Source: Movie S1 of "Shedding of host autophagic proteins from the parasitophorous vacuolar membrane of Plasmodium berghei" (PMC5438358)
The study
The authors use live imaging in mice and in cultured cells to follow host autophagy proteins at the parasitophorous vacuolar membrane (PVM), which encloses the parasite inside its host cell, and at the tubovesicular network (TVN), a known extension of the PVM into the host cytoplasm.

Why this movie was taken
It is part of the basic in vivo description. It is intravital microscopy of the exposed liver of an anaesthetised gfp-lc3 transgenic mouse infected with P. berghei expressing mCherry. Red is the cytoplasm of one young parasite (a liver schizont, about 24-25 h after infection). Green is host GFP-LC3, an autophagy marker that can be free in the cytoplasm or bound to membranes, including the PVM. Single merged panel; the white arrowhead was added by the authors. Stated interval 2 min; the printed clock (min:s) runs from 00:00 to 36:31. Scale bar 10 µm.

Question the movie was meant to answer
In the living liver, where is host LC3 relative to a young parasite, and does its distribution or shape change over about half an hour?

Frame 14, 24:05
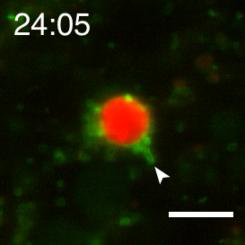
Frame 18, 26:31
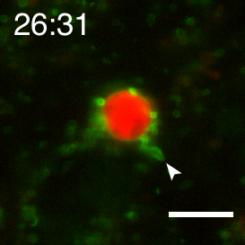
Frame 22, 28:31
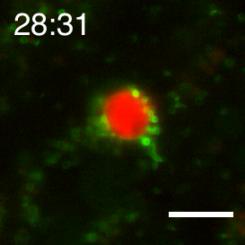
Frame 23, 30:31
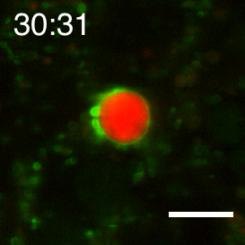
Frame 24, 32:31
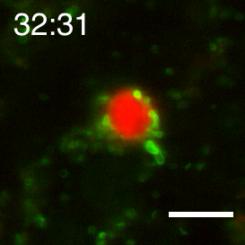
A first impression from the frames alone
A patch of host LC3 on the PVM becomes a tethered process about 5 µm long within roughly 10 minutes in the living liver. Seen: a patch at this site reaches about 2 µm at 18:05, about 4 µm as a tapered process at 24:05, about 5 µm at 26:31, and is still about 5.5 µm at 36:31. It swings, widens and slims in between. At 34:31 and 36:31 it appears together with a sharp PVM rim, whereas equally sharp-rimmed views at 00:00 and 06:00 show nothing there. Known: the TVN extends from the PVM and is dynamic in cultured cells. Inference: an LC3-bearing TVN tubule grew out from one fixed PVM site. Focal drift could have revealed part of an existing tubule.

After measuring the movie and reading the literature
Vacuole extension appears in living liver, already reported
In one cell of a living mouse liver, a patch of a host autophagy protein on the membrane around a young malaria parasite is later seen as a finger about 5 µm long; the authors already describe this, and focus shifts mean that when and how fast it grew cannot be read from the movie.

What cannot be tested comes first. Growth of this process needs a z-stack over time and a vacuole marker; this movie is a single merged plane with neither. The evidence is 1 process on 1 parasite.

A young malaria parasite in a liver cell sits in a vacuole whose membrane can send tubes into the host cytoplasm. The first reader saw a patch of host LC3 on this membrane become a process about 5 µm long within roughly 10 minutes.

The shape is there. Connected green signal beyond the parasite edge is 1-2 µm long at 0-6 minutes, 2.3-3.4 µm at 12-22 minutes and 4.5-5.9 µm from 24 minutes, except 2.3 µm at 30:31. It passes 4 µm in 6 of 7 late frames and 0 of 10 earlier ones at two thresholds. At a looser one this is 7 of 7 and 3 of 10, so the onset may be earlier. The right, top and left sectors show no such step; the crowded lower left is not a clean control. The patch already exists at 02:00.

The growth argument is weaker than it was put. Absence at 00:00 and 06:00 was the control. But 30:31 resembles those planes (r 0.81 and 0.83) and shows only faint broken signal, though the process is clear 2 minutes before and after. In the other in vivo movie with a process, S2, line signal is on in 49 of 94 frames with 33 changes, alongside visible focus shifts. On the other side, 36:31 resembles 06:00 just as well (r 0.82) and has the full process, and length still rises with time after removing blur (0.79). Blur also predicts length (-0.65), and blur and time drift together. I put real extension or rearrangement at about 0.6.

That this is tubovesicular network is inferred: UIS4 marks similar processes in S7 and Fig. S2a, and the 3D series S15 shows long LC3 tubules. LC3-cleared parasites in S3 show none. What drives it is untested.

None of this is new. The Movie S1 legend states that the arrowhead marks formation of an LC3-positive protrusion extending into the hepatocyte cytoplasm, and Fig. 1a prints this cell before and after. Patches entering the network and motile tubules are in Figs 2, 5 and S2 and in a later review. What is left is a length series for one process and a warning about its timing.

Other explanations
1. Focal drift uncovers an existing process, no net growth (about 0.35). For: 30:31, in a plane that resembles 00:00 and 06:00 (r 0.81, 0.83), hardly shows a process that is clear 2 min before and after, so the first reader's main control does not prove absence at the start. In S2, in vivo, line signal at a thin process is on in 49 of 94 frames with 33 on/off changes (from), alongside visible focus changes. Against: 34:31 and 36:31 also resemble the early planes (r 0.70-0.81 with 00:00 and 06:00) and do show it.
2. Drawn out as the parasite moves away from a fixed tip (under 0.05). The parasite shifts about 2 µm, but by eye the neighbouring disc moves the same way; landmark tracking failed, so this is not excluded by measurement.
3. A host vesicle chain or autophagosome beside the PVM, not TVN (about 0.1; overlaps with the above). No marker in this movie; UIS4 lies along similar processes in S7 and Fig. S2a.
4. Noise or compression: rejected, seen in six unique frames at one site.

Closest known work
Nearest: PMC5438358 (source, opened): same event in the same movie. Left over here: a length series for 1 process, and the finding that 30:31 undermines its timing.
PMC5995216 (review, opened at passages): PVM patches collect host factors and enter the TVN, which has dynamic tubular protrusions; general, no such cell measured in the passages read.
PMC8236947 (opened at passages): P. vivax TVN tubules, clusters and vesicles in fixed hepatocytes; it credits the live P. berghei TVN to Grützke et al. 2014 (Traffic; not opened). Same structure, no living liver.
PMC4518229 (opened at passages): motile tubular extensions of the P. berghei vacuole in red blood cells; other host cell, no LC3.
PMC5632962 (abstract opening in search only): LC3-labelled tubules that extend and grow during S. aureus infection; other pathogen.

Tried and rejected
Sharp-rim comparison with 00:00 and 06:00 as proof of growth: rejected because of 30:31. Tether drawn by parasite movement: disc template and red-granule tracking failed in several frames. Disc brightness as a depth marker: falls from about 22 to 18, but the search box hit its edge. Length at threshold 30: less specific, reported because it weakens the contrast.

